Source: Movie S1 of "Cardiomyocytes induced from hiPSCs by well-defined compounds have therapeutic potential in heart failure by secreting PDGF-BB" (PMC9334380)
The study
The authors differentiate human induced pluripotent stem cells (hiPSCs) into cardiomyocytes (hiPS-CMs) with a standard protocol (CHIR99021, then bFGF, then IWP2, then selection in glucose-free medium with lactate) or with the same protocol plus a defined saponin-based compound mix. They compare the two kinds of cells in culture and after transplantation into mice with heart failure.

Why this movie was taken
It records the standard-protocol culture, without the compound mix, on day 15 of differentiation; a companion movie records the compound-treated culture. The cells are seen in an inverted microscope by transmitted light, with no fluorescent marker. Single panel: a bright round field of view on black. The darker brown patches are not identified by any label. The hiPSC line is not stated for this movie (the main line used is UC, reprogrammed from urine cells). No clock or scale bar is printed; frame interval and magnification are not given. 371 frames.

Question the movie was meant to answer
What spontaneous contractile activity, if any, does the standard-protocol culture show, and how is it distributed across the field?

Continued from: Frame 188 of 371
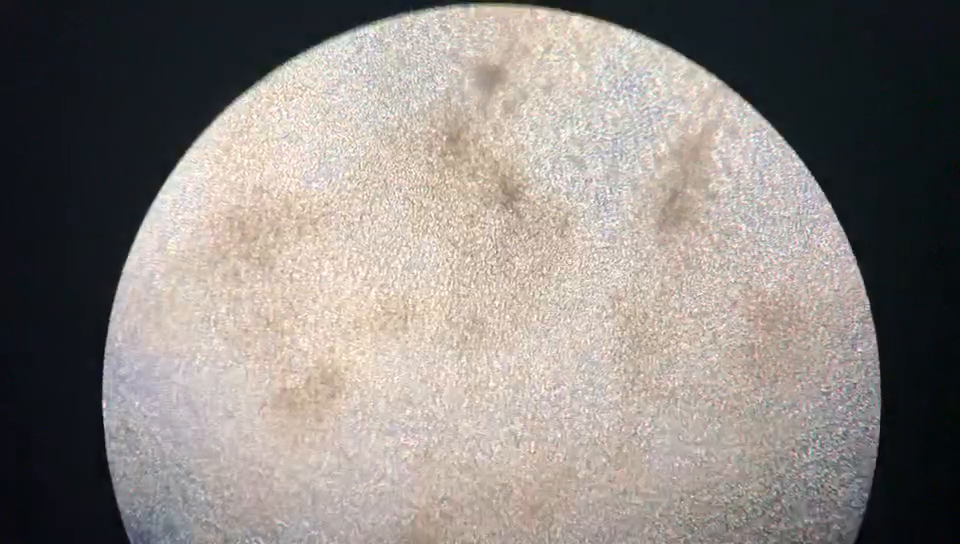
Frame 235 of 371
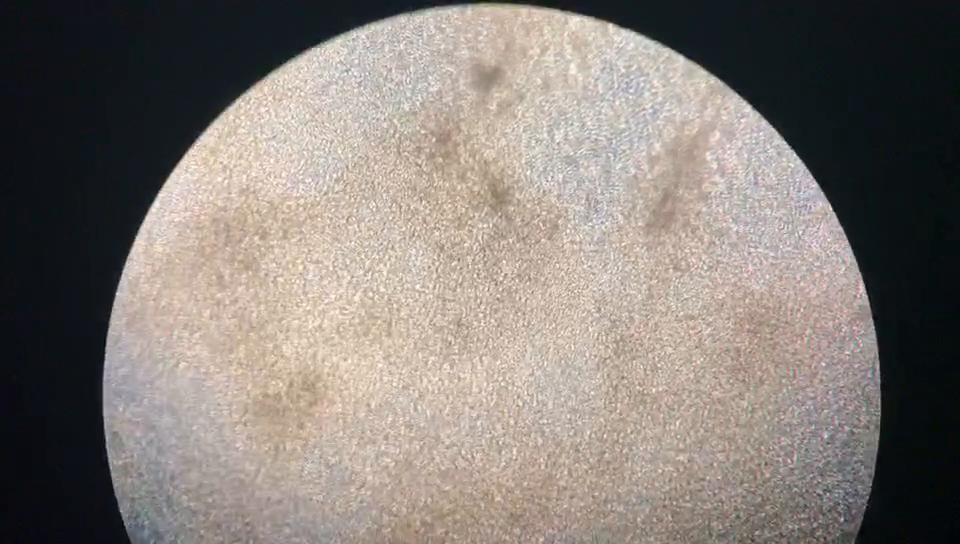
The contraction due after frame 188 crosses the sheet, which then holds and relaxes through another full cycle. The far right moves fastest near frame 192 and the lower-left cluster near frame 196; the latter reaches its rightward limit at frames 199–200, is already halfway back at frame 204 and has almost settled by frame 211. The compact sheet stays still to about frame 221. The cells then spread and move left, first on the far right from about frame 222, then on the left from about 227, and the lower-left cluster nears its limit by frame 235.

Both strokes have again come about 66 frames after the previous ones, so the culture is probably paced spontaneously at a steady rate. Their fixed order and shared right-to-left direction favour one travelling contraction followed by relaxation; separate pacemakers are now an unnecessary assumption.

The upper tissue between the top cluster and the centre is shifted about and distorted, but its area changes little compared with the lower sheet. It is probably mostly dragged, though weak contraction there cannot be excluded.

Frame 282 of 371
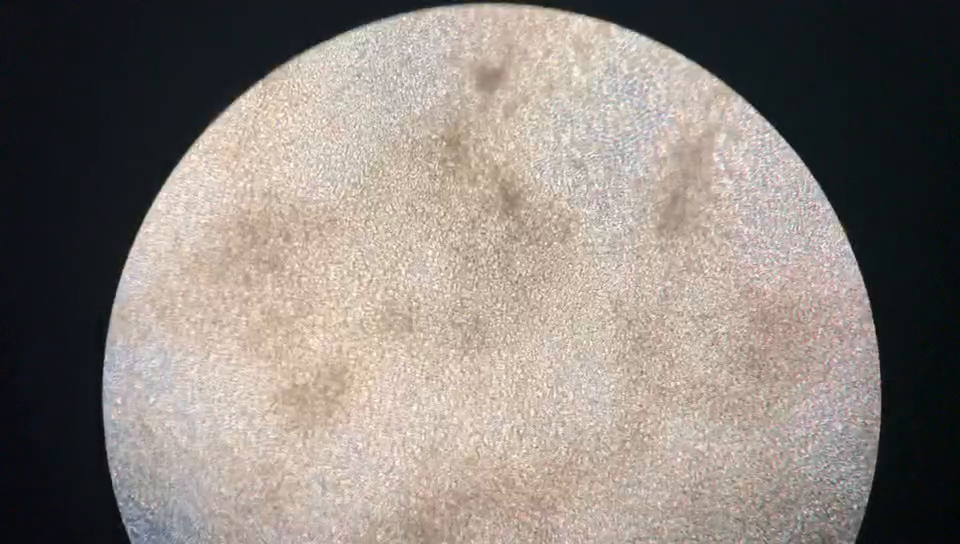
The sheet lies relaxed, contracts again and settles into its held state. The lower-left cluster is at its leftward limit to about frame 240 and drifts back slowly to about frame 255 while the cells stay spread, as expected of recoil after calcium clearance. The far right starts its fast shift at about frames 255–256, the lower-left cluster accelerates from about 259, and its rightward limit comes at frames 265–266. By frame 274 it has slid most of the way back, and by frame 282 the compact sheet is nearly still. The central clusters move about half as far, the elongated one about a third, and the top one hardly at all.

This limit comes 66 frames after the previous one, matching the leftward interval. Shortening again runs from right to left within about five frames. The lower tissue loses 6–10% of its area as the front passes, too widely for only the lower right to be contracting. Fast shortening and slower lengthening fit active contraction over much of the field, although outside pulling on passive tissue cannot be ruled out without calcium imaging.

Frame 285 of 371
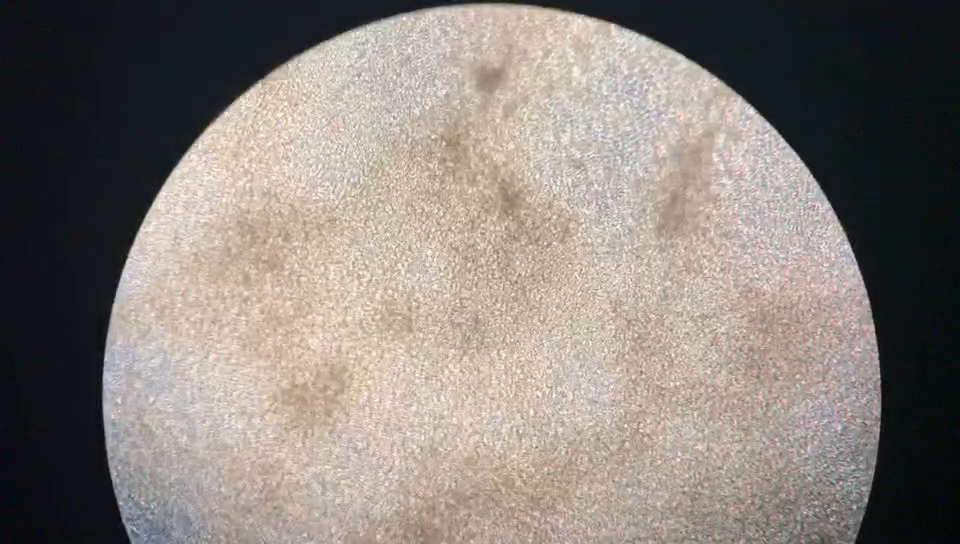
The sheet is still and compact, probably held in contraction between its fast shortening and its relaxation. The lower-left cluster holds its place to within the flicker between frames, as do the central, elongated, top and faint right-hand clusters, and no spreading smear appears like the one near frame 126. The slide that was slowing at frame 282 has effectively ended.

The spacing of the cells is the same as at frames 80–88 and clearly closer than in the slack sheet at frame 254. Tension is therefore probably balanced across the layer, with calcium still raised or only starting to fall, though calcium is not visible here. With a period of about 66 frames, the cells at the far right should begin to spread leftward within the next few frames and the lower-left cluster about five frames later; their absence would count against steady pacing.

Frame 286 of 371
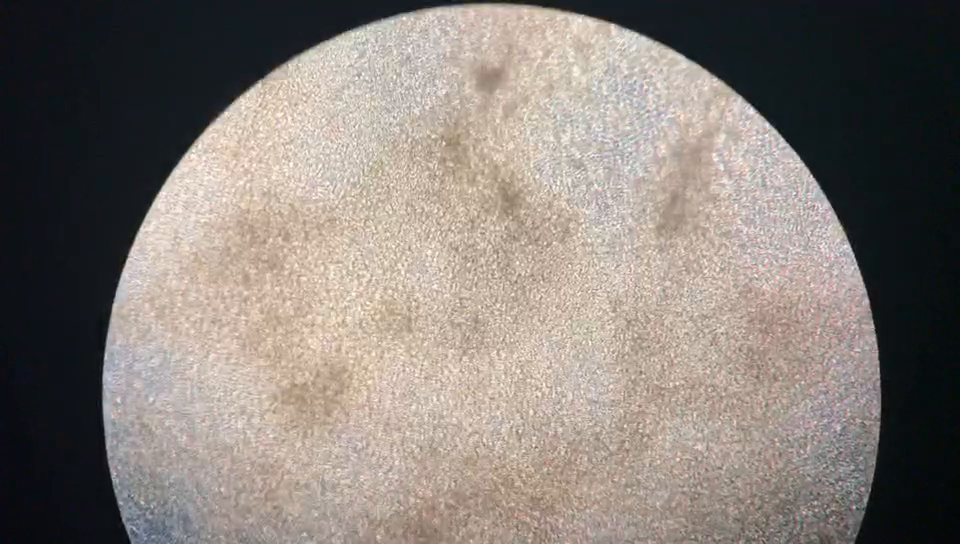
The sheet stays still in its compact state, with no new stroke visible in this single frame. The lower-left cluster and the fine grain beside it hold their positions, as do the central, elongated and top clusters. The small faint cluster between the lower-left and central ones changes outline and tint, and could seem to edge leftward, but the cells around it do not shift with it. Tissue coupled this tightly should move together, so video refresh is more likely than a local twitch.

The cardiomyocytes are therefore probably still shortened and holding tension against one another. One frame adds little to the timing: relaxation should show as a leftward shift starting at the far right, and any movement there is still within the flicker.

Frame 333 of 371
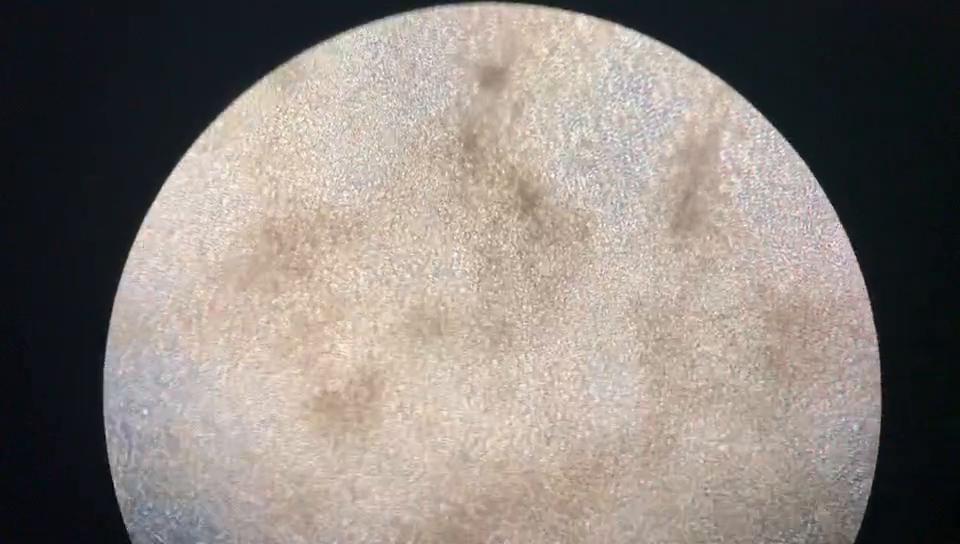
The sheet relaxes and contracts on schedule, so the pacing test set at frame 285 is met. The far right begins to move left by about frame 288, the lower-left cluster is clearly moving by 294 and strongly displaced by 302, and the cells spread apart. The slack tissue then recoils slowly toward frame 320.

The next contraction enters from the right. The far right starts moving by about frame 322; at 325 the grain there smears and it has made most of its shift, while the lower-left cluster is only beginning to speed up. That cluster reaches its rightward limit at frames 331–333, when the far right is already sliding back. The central clusters follow by about half its distance, and the elongated and top ones less. The same order was seen near frame 125, three cycles earlier, giving about 66 frames per beat.

Lengthening and shortening both run from right to left and take similar times to cross the field. This strengthens the single-wave reading, with excitation probably arriving from beyond the right edge. Local tugging still blurs the exact front.

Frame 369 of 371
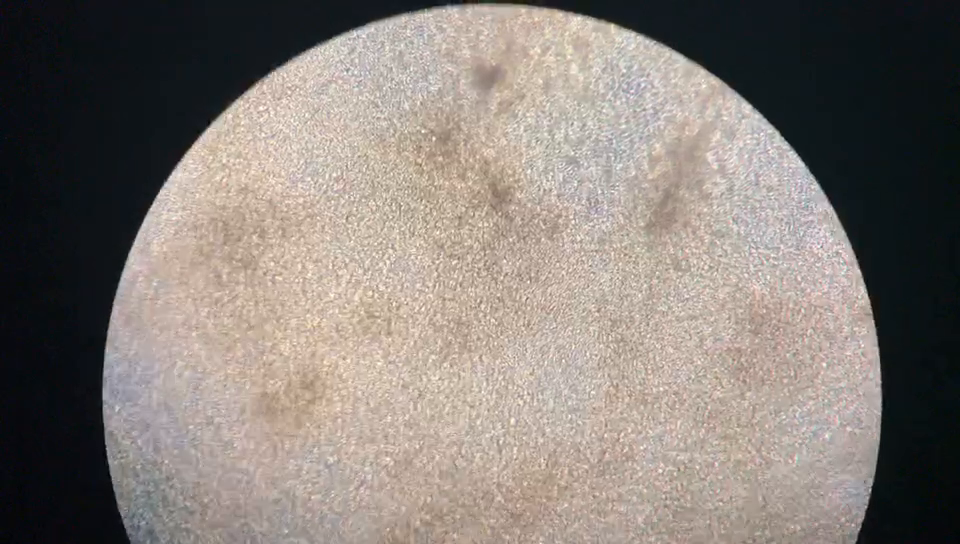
The sheet settles, holds its contraction, and starts its sixth visible relaxation on schedule. The lower-left cluster slides back quickly to frame 339, slows by 345 and is nearly still to about frame 353, with the cells still close together. The far right then moves left from about frame 354, the lower-left cluster is clearly moving by 360–363, and by 369 it is at its leftward limit and the cells have spread apart. The far right, which turned back near frame 364, has begun to recoil, so its distance over this interval looks smaller than its full stroke. The central clusters travel about half as far as the lower-left one, the elongated one about a third or less, and the top one hardly at all.

The previous leftward limit came near frame 303, so this beat again took about 66 frames. Such constancy points to stable spontaneous pacing, though without a frame interval I cannot give a rate.

Each beat is probably one contraction that crosses the field from right to left, is held, and relaxes in the same order.

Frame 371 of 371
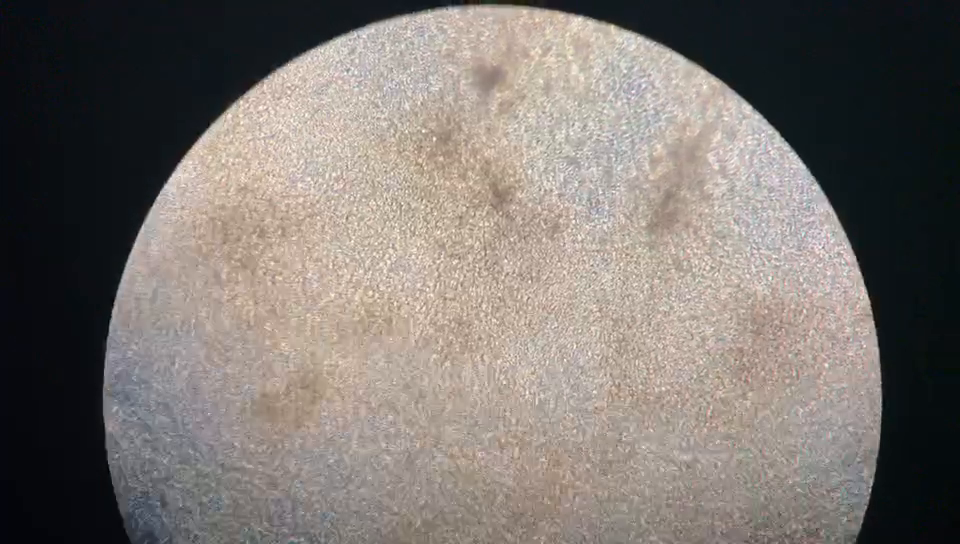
The movie ends with the sheet spread out and its right side already recoiling. The lower-left cluster stays at its leftward limit, the far-right tissue has been drifting back since about frame 364, and the central and top clusters barely move. The cell grain along the left and bottom softens without matching displacement, more likely video compression than contraction. Most cardiomyocytes in the lower field have probably relaxed, and the recoil of the left is not recorded.

Day-15 cells made by the standard protocol therefore beat spontaneously and regularly, with the largest excursions along the lower field and the least at the top. The two opposed strokes need not come from two sources. Cells draw together quickly from right to left, stay close for about half the cycle, and spread again in the same order, as one passing contraction and its relaxation would produce. Calcium or voltage imaging would show which cells truly contract and where excitation starts.

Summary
Day-15 cardiomyocytes made by the standard protocol form a dense, mechanically joined sheet that beats spontaneously about every 66 frames, with very little change. Each beat is best read as one contraction crossing the field from right to left. The cells first draw together quickly: the far right moves near frames 57–62, 122–128, 190–194, 256–261 and 322–327, and the lower left reaches its rightward limit about five frames later (67, 133, 199, 265, 331). The sheet then settles and stays compact and almost still (77–88, 142–154, 211–221, 278–287, 345–353), probably holding its contraction. It relaxes in the same right-to-left order. The cells spread apart by about 6–10% in area, with a brief overshoot, while tissue is drawn toward the still-contracted left (limits near 39, 104, 171, 237, 303, 370), and the slack sheet then recoils until the next front. Shortening is about twice as fast as lengthening. Calcium and voltage were not visible. At an ordinary 30 frames per second the rate would be about 27 beats per minute, but the frame rate is not given.

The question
The movie answers most of it. Spontaneous, regular contractile activity is clear: the field edge stays nearly fixed while the tissue moves through six leftward and five complete rightward strokes. Activity is distributed over most of the field. The whole lower two-thirds, left, middle and right, shortens and lengthens in sequence, and the front crosses the visible sheet in five to six frames. The largest excursions are along the lower field; the centre moves about half as far as the lower left, the elongated cluster about a third, and the top about a sixth. The upper tissue changes area little and is probably mostly dragged. No independently twitching islands were apparent. Local shortening fits active contraction, but a passive sheet stretched and released from outside is not excluded. This movie alone cannot show the compound mix's effect. The companion culture repeats about every 21 frames, so if both were filmed at the same frame rate, this one beats roughly three times more slowly.

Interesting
First, one travelling wave can explain both opposed strokes. A front arriving from the right pulls relaxed tissue rightward; when the right later relaxes first, the still-contracted left draws it leftward. In other hiPSC-derived sheets, contraction and relaxation waves both spread from a paced site, whereas under spontaneous beating they can start in different places [PMC7511828]. I am confident of the order, less so of the cause. Low-magnification voltage or calcium mapping would show whether excitation enters from the right, and a cut across the sheet would test whether it must.

Second, the sheet stays shortened for about half of each cycle. Prolonged action potentials or slow calcium removal, both plausible in immature cardiomyocytes, could hold it, but this is a guess. Simultaneous calcium and motion recording, with faster pacing, would show whether the hold follows calcium.

Third, the upper tissue hardly changes area while the sheet below loses and regains 6–10%. It may hold fewer cardiomyocytes, be stiffer or better anchored, or contract too weakly to shorten against its neighbours. Staining for troponin T, fibroblast markers and connexin 43 after imaging, with local stiffness measurements, would test this and identify the darker clusters.

